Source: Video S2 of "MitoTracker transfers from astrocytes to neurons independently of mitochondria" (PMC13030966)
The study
The authors label mitochondria of cultured mouse cortical astrocytes in two ways, with a genetically encoded outer-membrane GFP (GFP-OMM) and with the dye MitoTracker Red CMXRos, then image neurons exposed to these astrocytes or to their conditioned medium (ACM).

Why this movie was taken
It tests exposure without astrocytes present. Live primary mouse cortical neurons express cytoplasmic mTagBFP2 (blue, neuron fill). They are first imaged in their own medium (0 min); ACM, collected over 24 h from washed dual-labelled astrocytes and spun to remove cells and debris, is then added during acquisition (label "+ ACM"). Four panels: GFP-OMM (green, top left), mTagBFP2 (blue, top right), MitoTracker (magenta, bottom left), merge (bottom right). Spinning-free iSIM confocal z-stacks, 60× objective, one every 2 min; printed clock runs 0 to 66 min. Scale bar 20 µm. How the stacks were projected for the movie is not stated.

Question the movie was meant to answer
After ACM is added, does signal from either astrocyte mitochondrial label appear at the neurons, and if so when and where?

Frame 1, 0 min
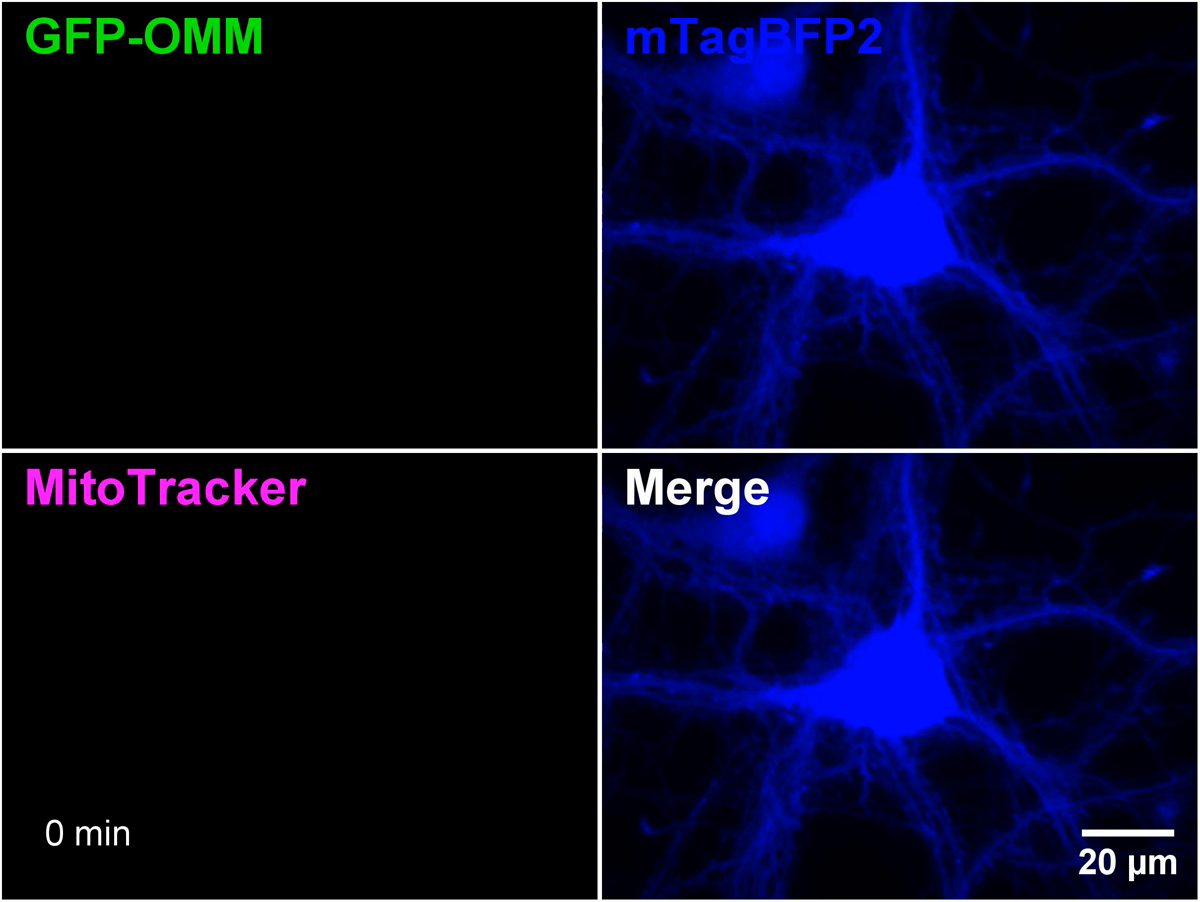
The system is a living cortical neuron in its own medium, not yet exposed to anything from astrocytes. Cytoplasmic mTagBFP2 fills its soma and tapering dendrites, which run among finer neurites, some probably from other cells; a second, blurrier soma lies nearby. The dendrites are continuous and bear short, spine-like side twigs, with no beading or fragmentation beyond an isolated swelling on a thin neurite, so the cell looks healthy. Its own mitochondria, which normally supply ATP and buffer calcium in soma and neurites, must be there but carry no label.

The experiment asks what astrocytes release that can reach this cell without contact. GFP-OMM is a protein anchored in the mitochondrial outer membrane, so it should arrive only with astrocyte-derived mitochondria, membrane fragments or released protein. MitoTracker Red CMXRos is a small, membrane-permeant cation drawn into mitochondria by their negative membrane potential and held partly by reaction with thiols. Any unbound dye in the ACM could therefore enter the neuron and stain its own mitochondria. Both labels appearing together on the same structures would favour organelle transfer; MitoTracker alone would raise the possibility of dye leakage.

At 0 min, both the GFP-OMM and MitoTracker channels are dark, even over the very bright soma. At these display settings, neither autofluorescence nor mTagBFP2 bleed-through mimics either label, giving a clean baseline for later signal.

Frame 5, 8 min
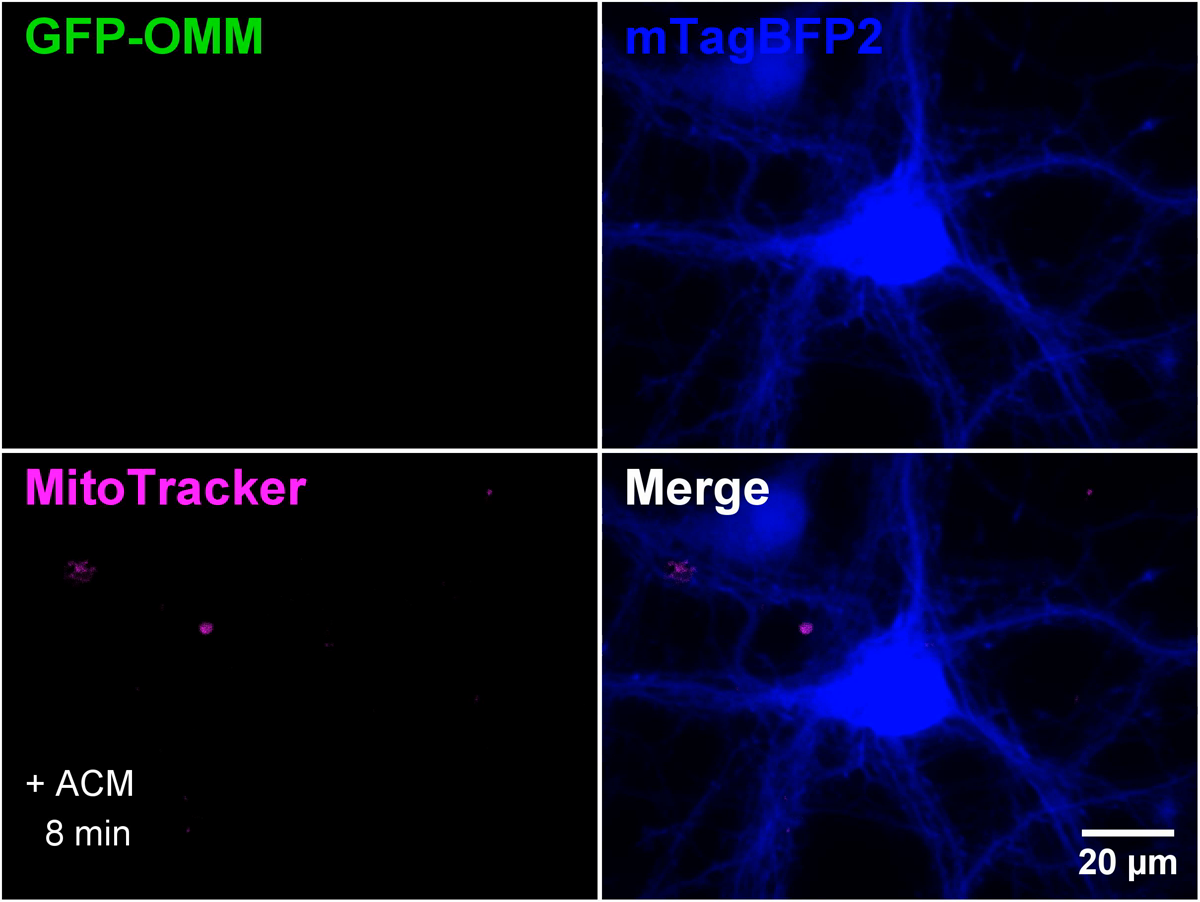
The ACM delivers MitoTracker signal to the culture almost at once, but without GFP-OMM. MitoTracker is still absent at 2 min, then appears in the first "+ ACM" stack at 4 min as a compact body about 3 µm across and a ragged cluster about 6 µm across. Both stay in place through 8 min, but they behave differently: the cluster roughly triples in brightness, while the compact body is already bright at 4 min, dips, and is only slightly brighter at 8 min. A third, faint spot is seen only at 4 min, and a few tiny puncta emerge elsewhere.

The cluster's steady rise in a fixed place suggests a structure already in the dish taking up free dye: perhaps debris, or mitochondria in a cell lacking mTagBFP2. The compact body is less clear. It may have loaded within one interval, or it may be a labelled particle from the ACM that settled and stuck; the brief third spot was possibly a particle drifting through. GFP-OMM darkness argues against intact dual-labelled mitochondria, unless their GFP is below detection.

The filled neuron itself has not clearly acquired dye: the compact body lies in a gap between its neurites, and its soma shows no mitochondrial network. Its soma and dendrites keep their shape, so adding ACM causes no visible acute injury.

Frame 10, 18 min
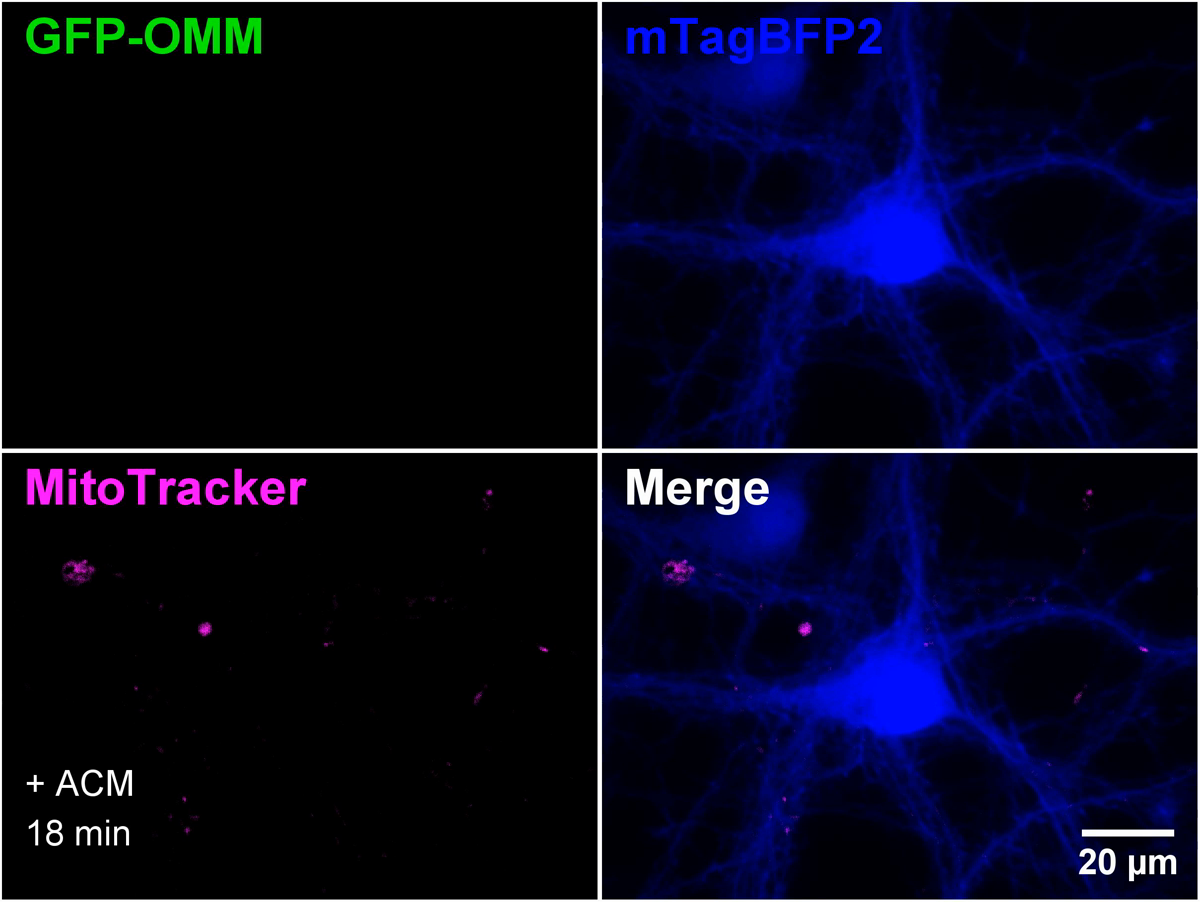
MitoTracker dye now appears to be reaching the neurites, still without GFP-OMM. Between 8 and 18 min, faint puncta strengthen gradually in place and more emerge across the field. Several lie over mTagBFP2-filled processes: along the bundle below the soma, beside the base of the upper dendrite, and on the curving dendrite, where a bright spot stands out by 18 min. Some are short rods about 1-3 µm long, the size and shape expected of neuritic mitochondria.

Slow brightening at many scattered sites fits free dye accumulating in resident, polarised mitochondria better than pre-labelled particles landing, which should arrive already bright. Because the projection is unknown, overlap cannot prove that the puncta are inside the neuron. The soma still shows no stained network, so if dye is entering, uptake is patchy or mostly below the display threshold.

The ragged cluster fills into a rounder, mesh-like body with dark gaps, possibly a small cell or debris taking up dye. mTagBFP2 dims slightly, probably through bleaching, since the neuron keeps its shape.

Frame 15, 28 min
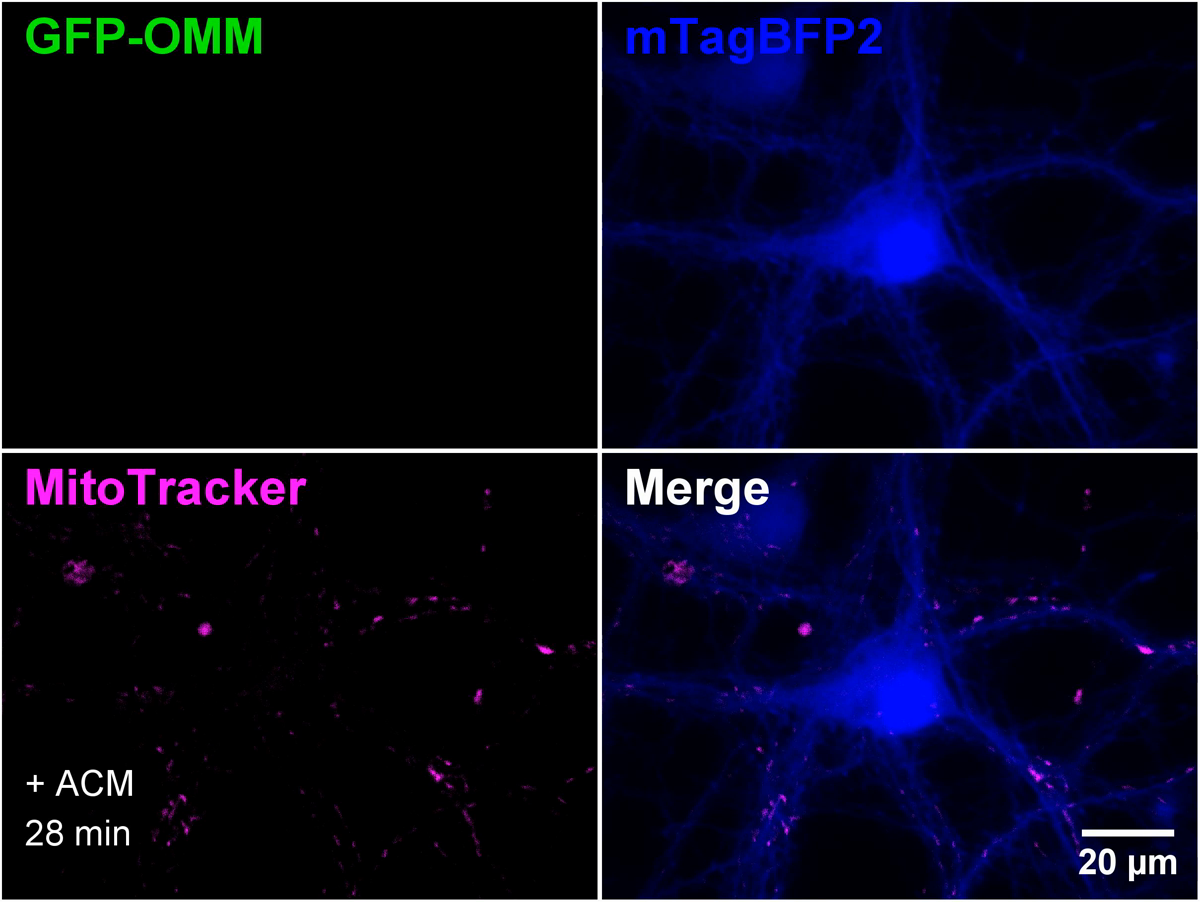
MitoTracker dye is now marking what look like resident mitochondria along much of the neurite network, still without any GFP-OMM. Between 18 and 28 min the few faint puncta become dozens, with rods about 1-3 µm long lining up along the lower dendrites, the bundle below the soma and the process to its left. This end-to-end spacing is typical of neuritic mitochondria, and many sites brighten together in place, as expected if free dye from the ACM accumulates in polarised mitochondria. Settling particles would not be expected to sort into such rows.

One row runs just beside the curving dendrite rather than within its filled shaft, so some mitochondria probably belong to neurites lacking mTagBFP2. The soma gains only sparse puncta, perhaps because dye reaches its thicker, crowded cytoplasm more slowly or the signal is still below display threshold.

The two bodies that lit up first barely change now, suggesting their uptake has plateaued. mTagBFP2 keeps fading, but the dendrites remain intact.

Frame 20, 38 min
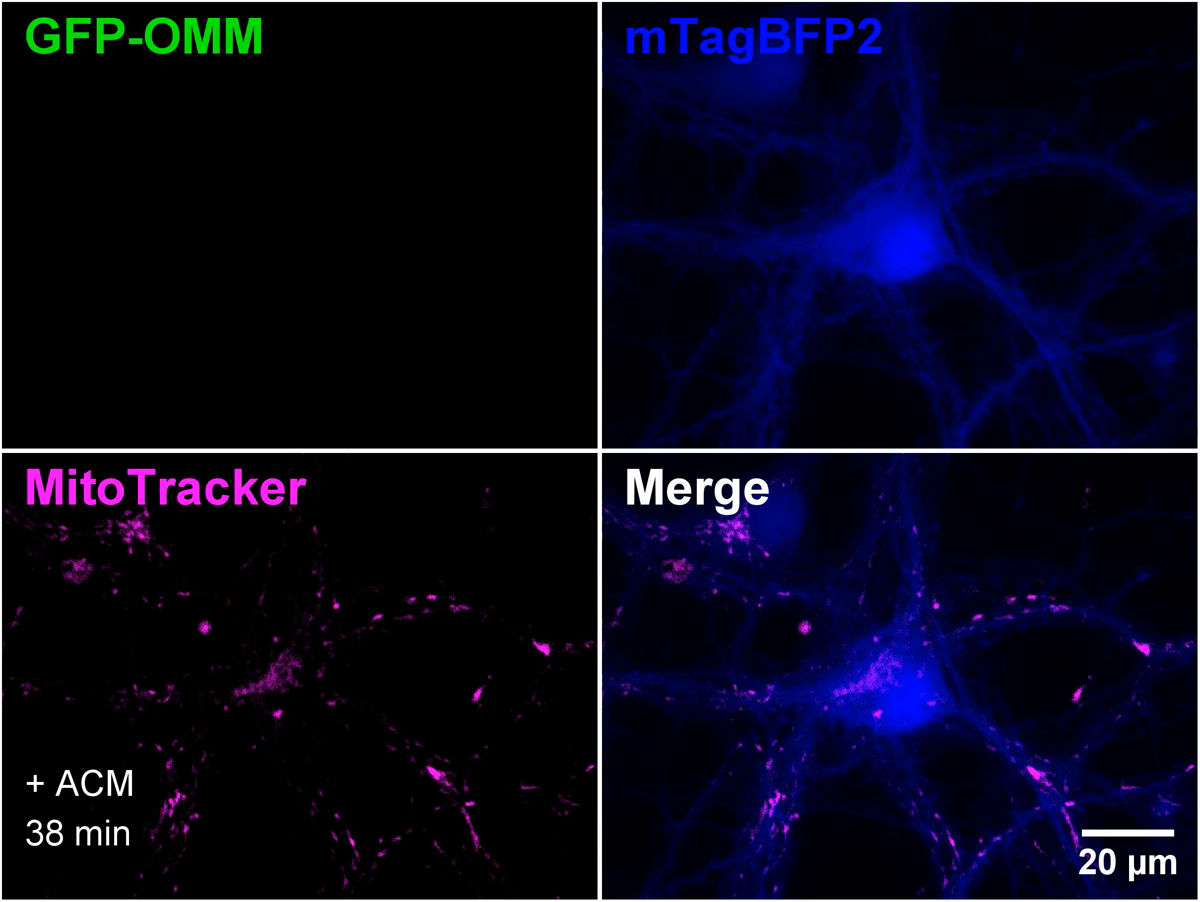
MitoTracker dye now stains what is most likely the neuron's own somatic mitochondria, the step missing until now. A faint haze in the soma at 30-32 min sharpens by 34 min and brightens through 38 min into a dense, granular network. It fills cytoplasm toward the left-hand process and largely spares the brightest round mTagBFP2 region, probably the nucleus, as perinuclear mitochondria would. A similar cluster brightens over the same minutes beside the second, blurrier soma.

A whole network emerging in place within minutes fits free dye crossing the membrane and accumulating in polarised mitochondria. Mass arrival of astrocyte organelles is unlikely, and GFP-OMM stays dark. Transport from the neurites also fits poorly, since their rows of rods remain and brighten. The soma's lag supports slower loading of a large, mitochondria-rich volume than of thin neurites, though an overlying unfilled cell cannot be excluded in projection.

A separate round body also emerges beside the probable nucleus from 32-34 min and brightens in place to almost 2 µm across by 38 min. Its gradual loading fits a resident structure, perhaps a rounded mitochondrion or another compartment that traps the dye.

The dendrites remain intact as mTagBFP2 fades, so dye loading causes no visible structural damage.

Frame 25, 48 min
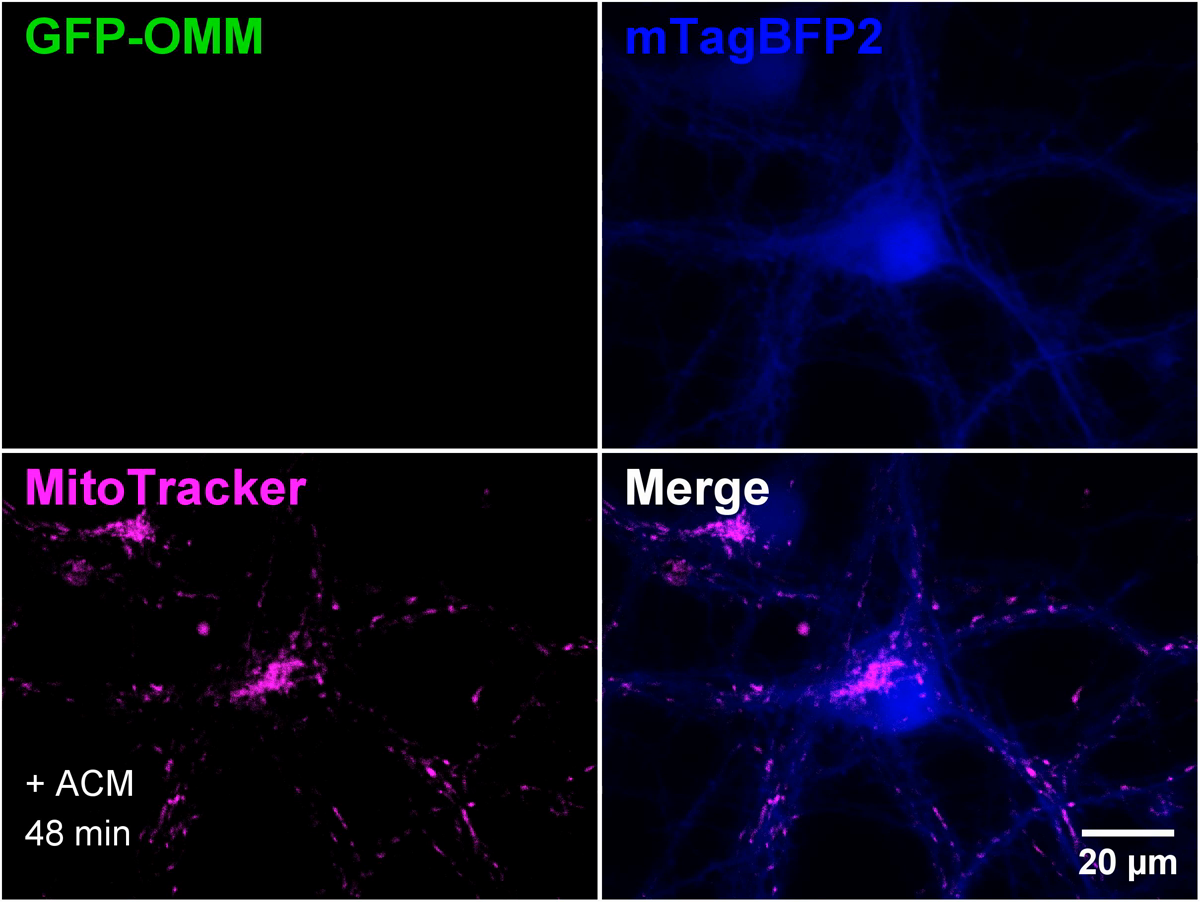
The neuron's somatic mitochondria are still loading MitoTracker dye and are now the most heavily stained compartment. The perinuclear network brightens in every stack, by about 40% from 38 to 42 min and then faster, to about 2.6 times its 38 min level by 48 min. It keeps its position and still spares the probable nucleus, while more puncta appear around it, toward the base of the upper dendrite. The cluster beside the second soma roughly doubles over the same minutes. This shared timing fits a common pool of free dye reaching resident, polarised mitochondria.

The neurites no longer brighten steadily. At 40 min the bundle below the soma and the left-hand process lose roughly a quarter to a third of their signal, and the two early bodies outside the neuron dim too, so part of this is probably focus or illumination rather than a change in neuronal membrane potential. By 48 min the left-hand process and lower dendrites exceed their 38 min signal, whereas the bright spot on the far curving dendrite fades. Bleaching or mitochondrial movement may add to this, so intensity alone does not measure uptake.

The round body beside the nucleus stays bright to 46 min, then drops out of view at 48 min while the network beside it brightens; it may have shifted in depth.

GFP-OMM remains undetectable even where MitoTracker is strongest, further weakening the case for transferred dual-labelled mitochondria. The soma and dendrites stay intact.

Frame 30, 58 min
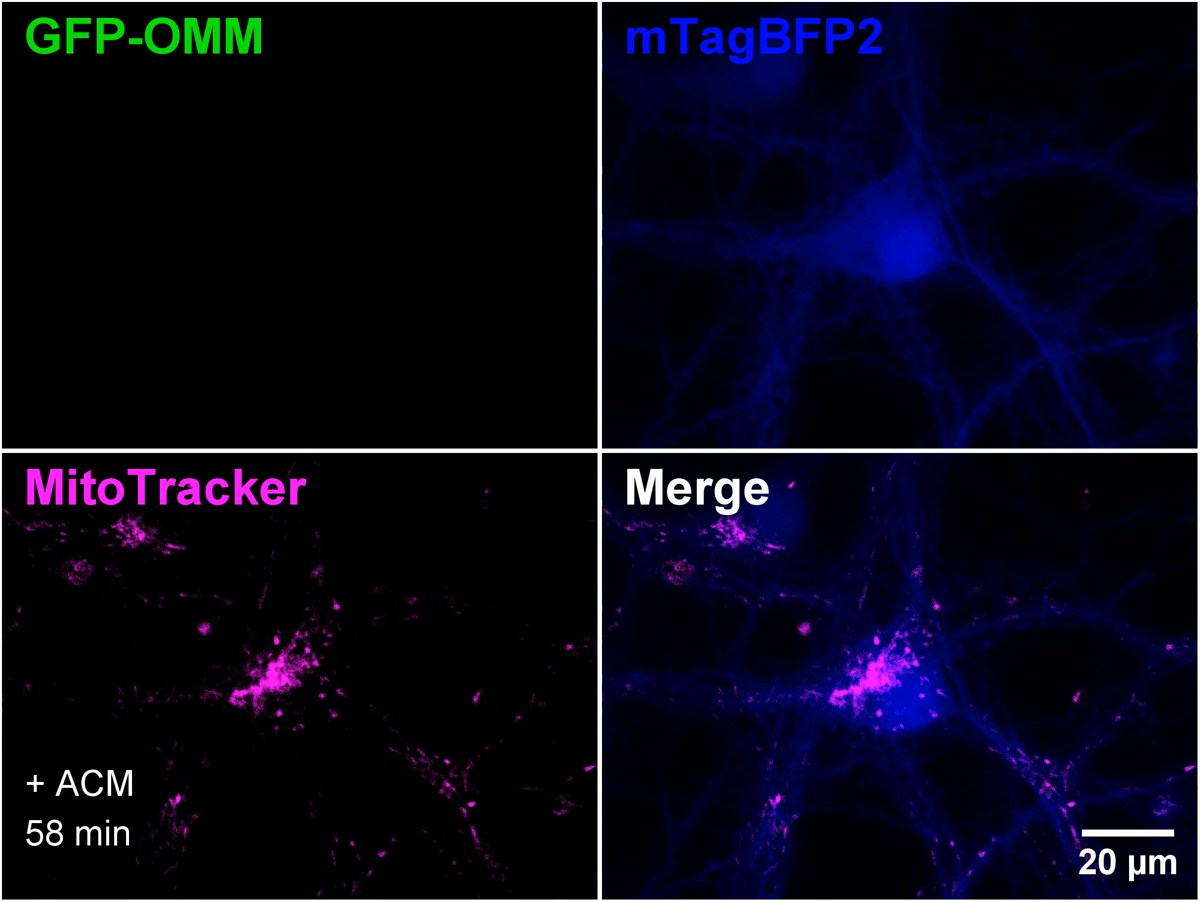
The neuron's soma goes on gaining MitoTracker label while many of its neurites lose theirs, and GFP-OMM is still undetectable. At 50 min every compartment dims at once: the somatic network by only about a sixth, the bundle below the soma by more than half. The network then passes its 48 min level, ends about a quarter brighter at 58 min, and extends toward the base of the upper dendrite. The round body beside the probable nucleus, out of view at 48-50 min, returns in the same place at 52 min and weakens again by 58 min; smaller round puncta are scattered around the soma. They could be resident mitochondria still loading, mitochondria rounding under light or dye stress, or surface-bound particles.

By 58 min the rods along the curving dendrite nearly vanish and those in the left-hand process and lower dendrites thin out. The cluster beside the second soma also dims, so the earlier parallel rise does not persist. The two early bodies outside the neuron dip at 50 min as well, pointing to focus or illumination as at least part of the cause. Light can drive CMXRos-loaded mitochondria to lose potential in other cells (PMC6009383), so bleaching or depolarisation may add to it, but nothing here reports potential separately.

Mass transport into the soma is not visible. The mTagBFP2-filled dendrites remain continuous, so the lost signal does not reflect neurite breakdown.

